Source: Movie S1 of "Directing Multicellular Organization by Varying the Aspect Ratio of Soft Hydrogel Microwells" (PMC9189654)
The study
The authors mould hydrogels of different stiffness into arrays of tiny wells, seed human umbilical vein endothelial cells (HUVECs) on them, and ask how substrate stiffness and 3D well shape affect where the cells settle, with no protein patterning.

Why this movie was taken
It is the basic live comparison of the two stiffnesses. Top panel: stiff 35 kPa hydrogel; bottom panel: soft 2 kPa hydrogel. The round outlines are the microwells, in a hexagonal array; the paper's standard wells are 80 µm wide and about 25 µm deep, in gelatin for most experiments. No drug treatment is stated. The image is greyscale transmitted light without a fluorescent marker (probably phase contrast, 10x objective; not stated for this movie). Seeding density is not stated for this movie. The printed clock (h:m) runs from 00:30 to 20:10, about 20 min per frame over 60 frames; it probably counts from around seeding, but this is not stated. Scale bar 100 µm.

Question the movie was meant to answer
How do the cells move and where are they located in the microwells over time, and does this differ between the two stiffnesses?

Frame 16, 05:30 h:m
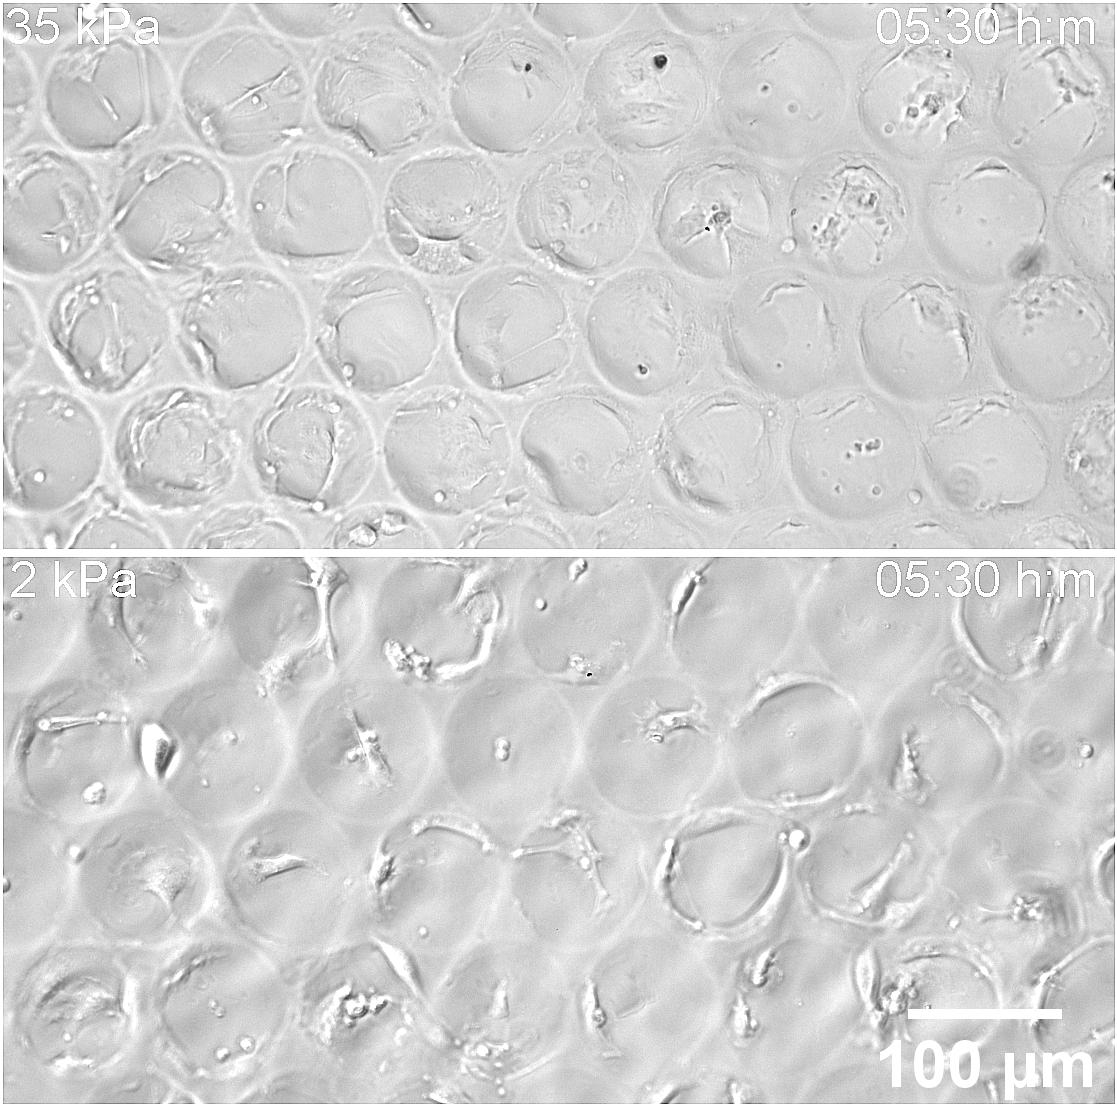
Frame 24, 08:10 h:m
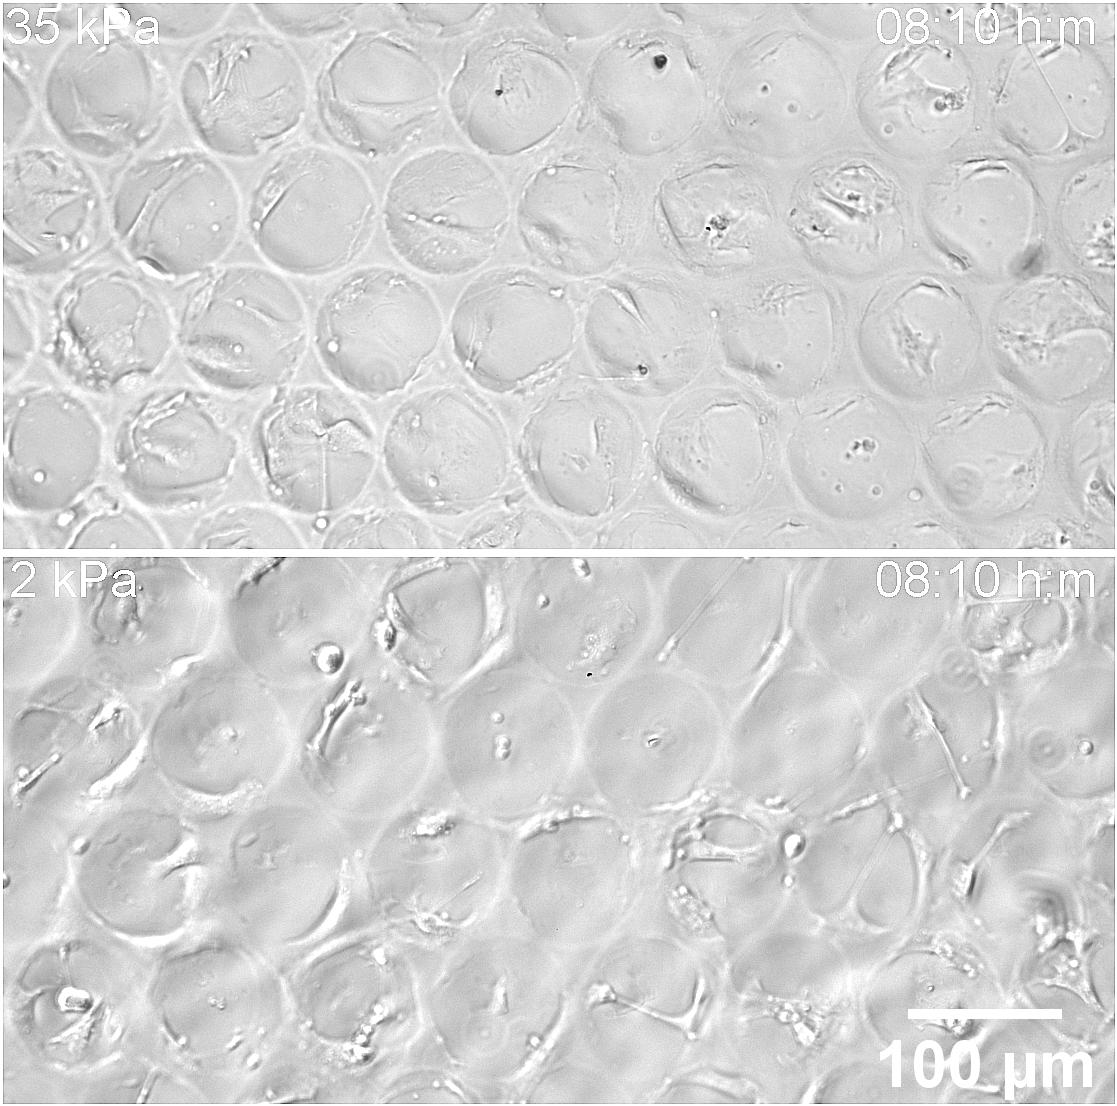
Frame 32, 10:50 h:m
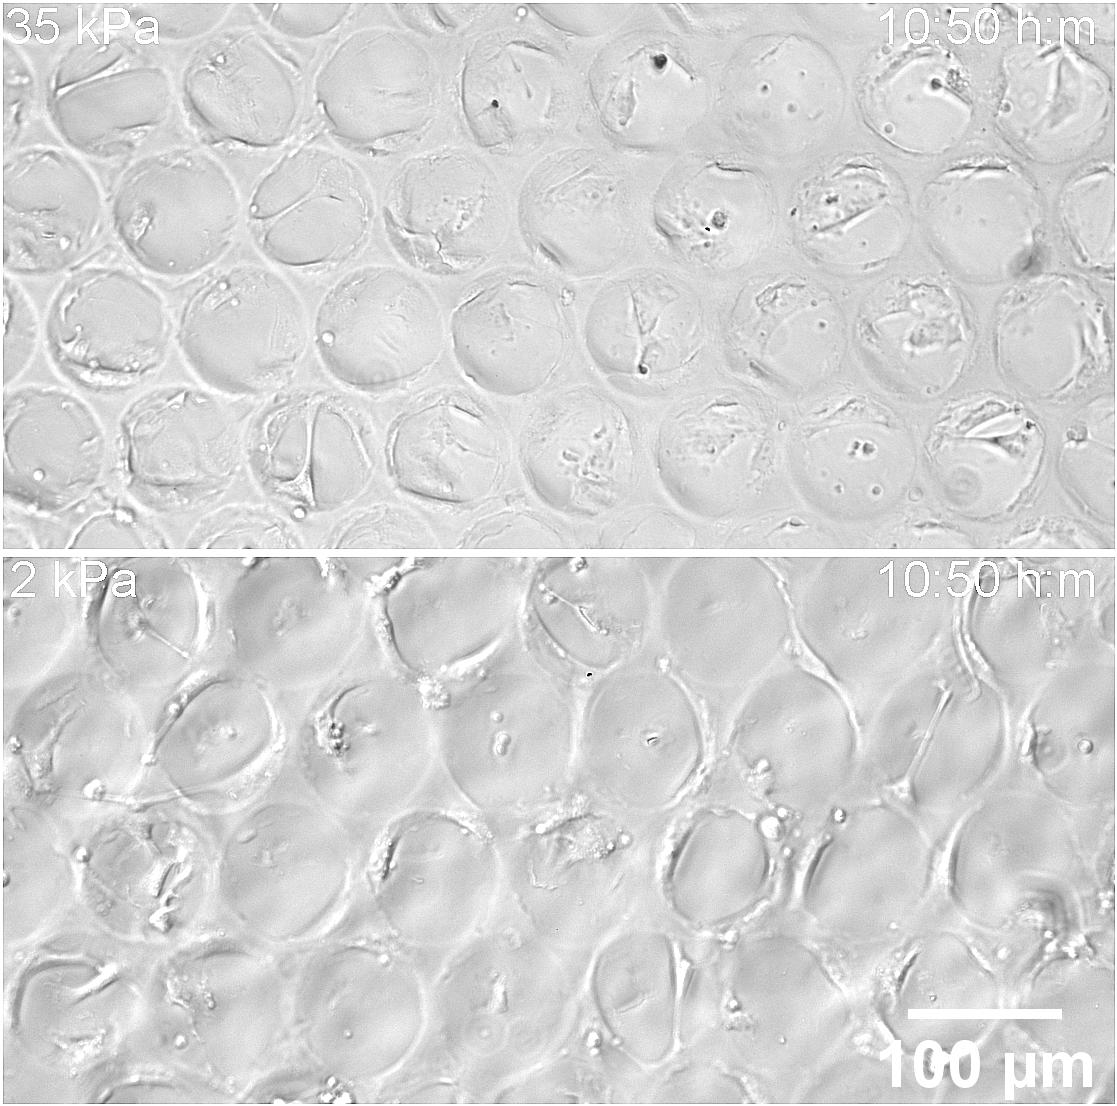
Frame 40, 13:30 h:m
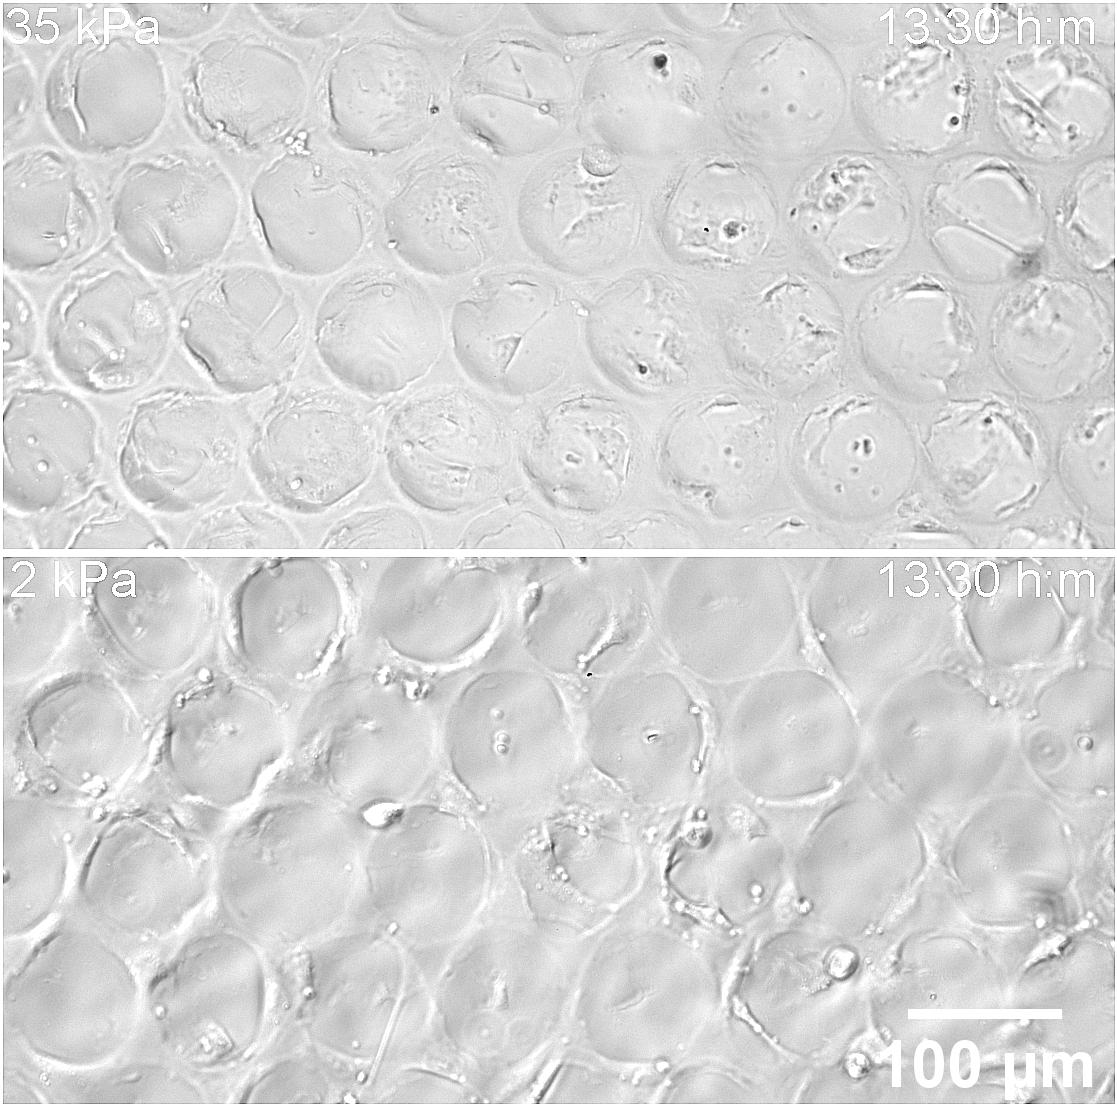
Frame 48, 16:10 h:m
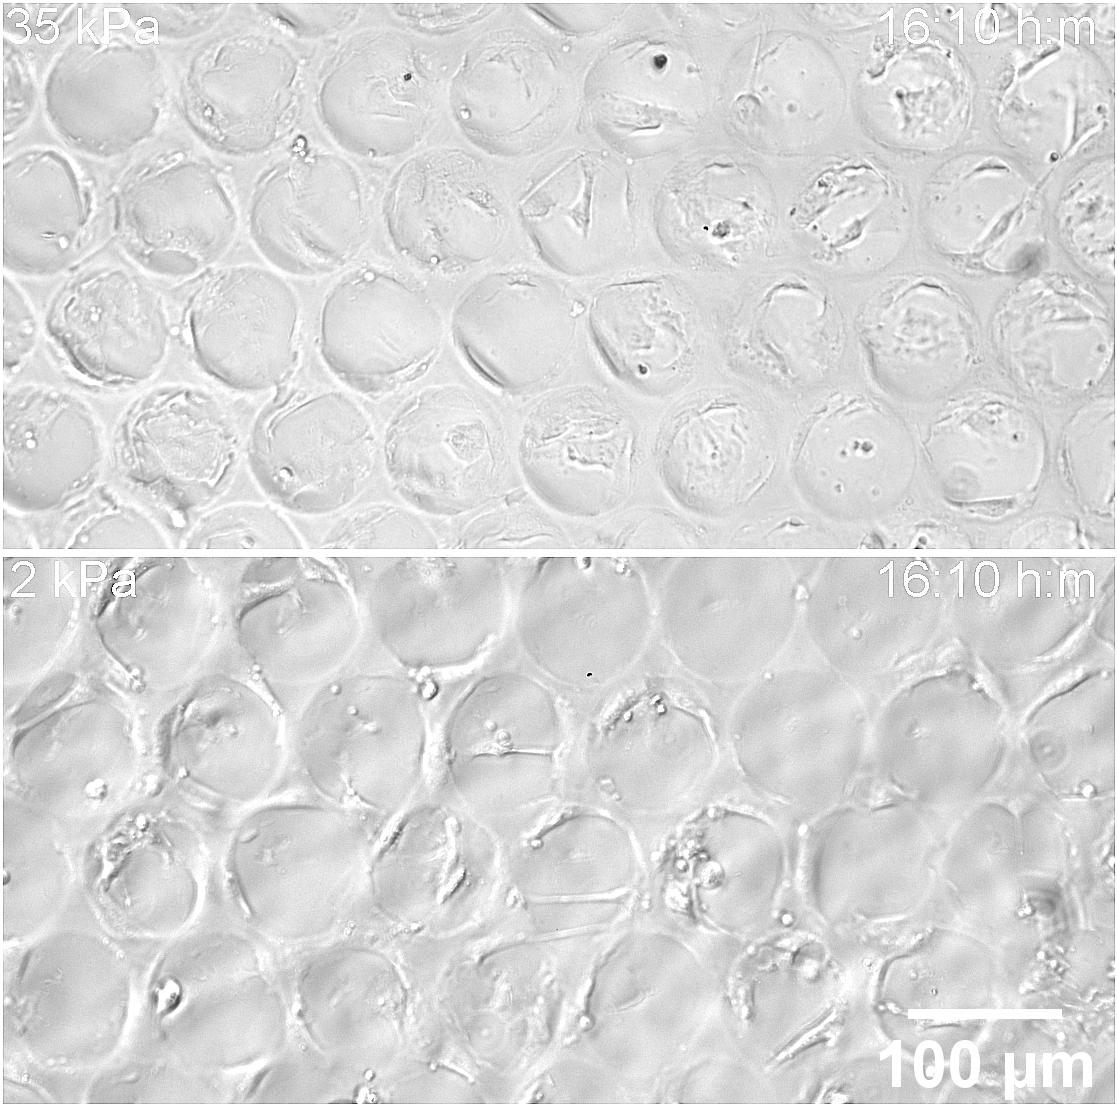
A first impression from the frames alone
Smooth round or oval openings keep forming inside cell material that partly covers soft wells. In several soft wells, cell material frames an opening smaller than the well, off-centre, and smoothly rounded rather than ragged. The notes mention only the 18:50 oval gap, but similar openings recur in other wells from about 03:50. A smooth free edge that curves inward between anchors is expected when contractile actin cables run along an unattached cell edge (established for cells bridging non-adhesive gaps). The inference is that cells sometimes span part of the concavity as a suspended sheet or web, and that rings and ridge bands may be what remains as the opening widens to the rim. Openings between separate cells, or optical edges of a curved gel, could look the same.

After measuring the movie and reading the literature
Rounded gaps form as cells line wells
Smooth, off-centre gaps do appear inside cell material in soft wells, but only two of the six examined in detail widened toward the rim, one stiff well shows a similar gap, and the movie cannot show whether any edge hangs above the gel.

What cannot be tested comes first: this greyscale top view shows neither actin, tension nor height, so whether cells hang across the bowls is undecided. And the proposed fate, openings widening into rim rings, holds in only two of six soft wells examined in detail, which were picked because they showed openings.

What is seen is real. Endothelial cells in soft wells repeatedly frame smooth, off-centre patches of bare gel. Traced from nine shifted starting points, edges score 5.1-7.2, against 3.0-3.4 in cell-free wells, and the fixed background along them is weak. Two cautions: the tracer finds equally round shapes in empty wells, so smoothness is judged by eye, and a fixed shaded patch exaggerates the dark oval in row 2 well 2.

In row 3 well 5 an arc well off-centre becomes a nearly concentric ring as the opening grows from about 1390 to 3570 um2 over two hours, with reversals. Row 3 well 3 grows from about 1300 to 4380 um2. The others differ: one cell withdraws and then divides; one opening is a loop of thin arms that collapses; one is a brief gap between cells; one gets smaller by eye. A stiff well forms a similar opening without consistent widening, so the openings are not exclusive to soft gel. Low-density movie S2 shows comparable arcs and strands, by eye.

The simplest reading is that cells retract toward or along the rim, and tension between anchors smooths their free edges. The paper's fixed 24 h images agree: rounded openings smaller than the well are lined by actin, one with a strand across it (also). Those are other cells at a later time.

The hint of suspension is a pair of thin strands across row 3 well 5 after the cell edge has moved on. Their sag is smaller than for a taut line pressed onto the assumed bowl at frames 13, 14 and 16, but frame 15 goes the other way and the difference is 0.7-2.4 um, so the test fails to separate the two. Published side views show no cell spanning a well.

The source paper pictures the end state; the text read, now including most of Methods, does not describe these dynamics. Contractile gap edges with suspended sheets and detachment from concave walls are known in epithelia. What remains is a modest new case of a known kind: a time course in two wells. Live confocal side views of the first 6 h would decide it.

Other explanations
1. Suspended sheet or web: about 15% that even one edge (best B, 1 of 6) was clearly off the gel. The deciding test, live side view, cannot be run. For: two thin straight strands cross B at frames 13-16 after the sheet edge moves on. Sag 0.46, 0.30, -0.26 um at frames 13, 14, 16 against 0.7, 1.6, 2.4 um for a taut line held on an assumed 40 x 25 um ellipsoid. Against: frame 15 gives -1.59 um against 2.0, so the test does not separate the two; at frame 13 the difference is within tracing error; stuck retraction fibres need not be geodesics; the chord clears the floor by only 2-5 um. Published side views show no cell spanning a well, though at 24 h and in few wells.
2. Gaps between separate cells or arms: likely the main account of D and E, contributes in C and F.
3. Fixed shading or rim optics: not the whole account (edges move; low background), but contributes in A.
4. Mitotic rounding: explains the later retraction in A only.
5. Soft-specific process: not supported (1 stiff well). Frequencies not compared.
6. Concavity-specific process: untested; the published flat 2 kPa image also has a few, more ragged, gaps (Fig. S11B).

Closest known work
Nearest opened: PMC9189654 (source): same cells and wells, actin-bordered openings in fixed images at 24 h. Left as new: only that openings appear and vanish over 20-minute steps from about 3 h, and that 2 of 6 widened into rim-like rings.
PMC4309897 (Vedula 2015, opening part read): keratinocytes around non-adhesive flat gaps form contractile actin-cable edges and suspended sheets. Same: smooth, high-contrast gap edges. Differs: those gaps close; B and C widen, on adhesive concave gel.
PMC6398478 (Maechler 2019, opening part read): contractile epithelia detach from inside curved alginate tubes. Same: detachment from a concave wall in principle. Differs: confluent epithelium, larger radius.
PMC10482382 (abstract only): actin cables at concave cell fronts. PMC5490010 (abstract only): actomyosin cable around endothelial transcellular tunnels; an analogy only.

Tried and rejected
Circularity as proof of smoothness: cell-free wells score as high. Contours C52, C54, D33-34, E57 shape, F59, F60, B19: leaked, locked wrongly or seed-dependent. Strand straightness as proof of suspension: expected difference too small, frame 15 against. Stiffness-specific claim: dropped after the stiff well. General 'widens to the rim' claim: narrowed to 2 of 6. Blind census per stiffness: not done.

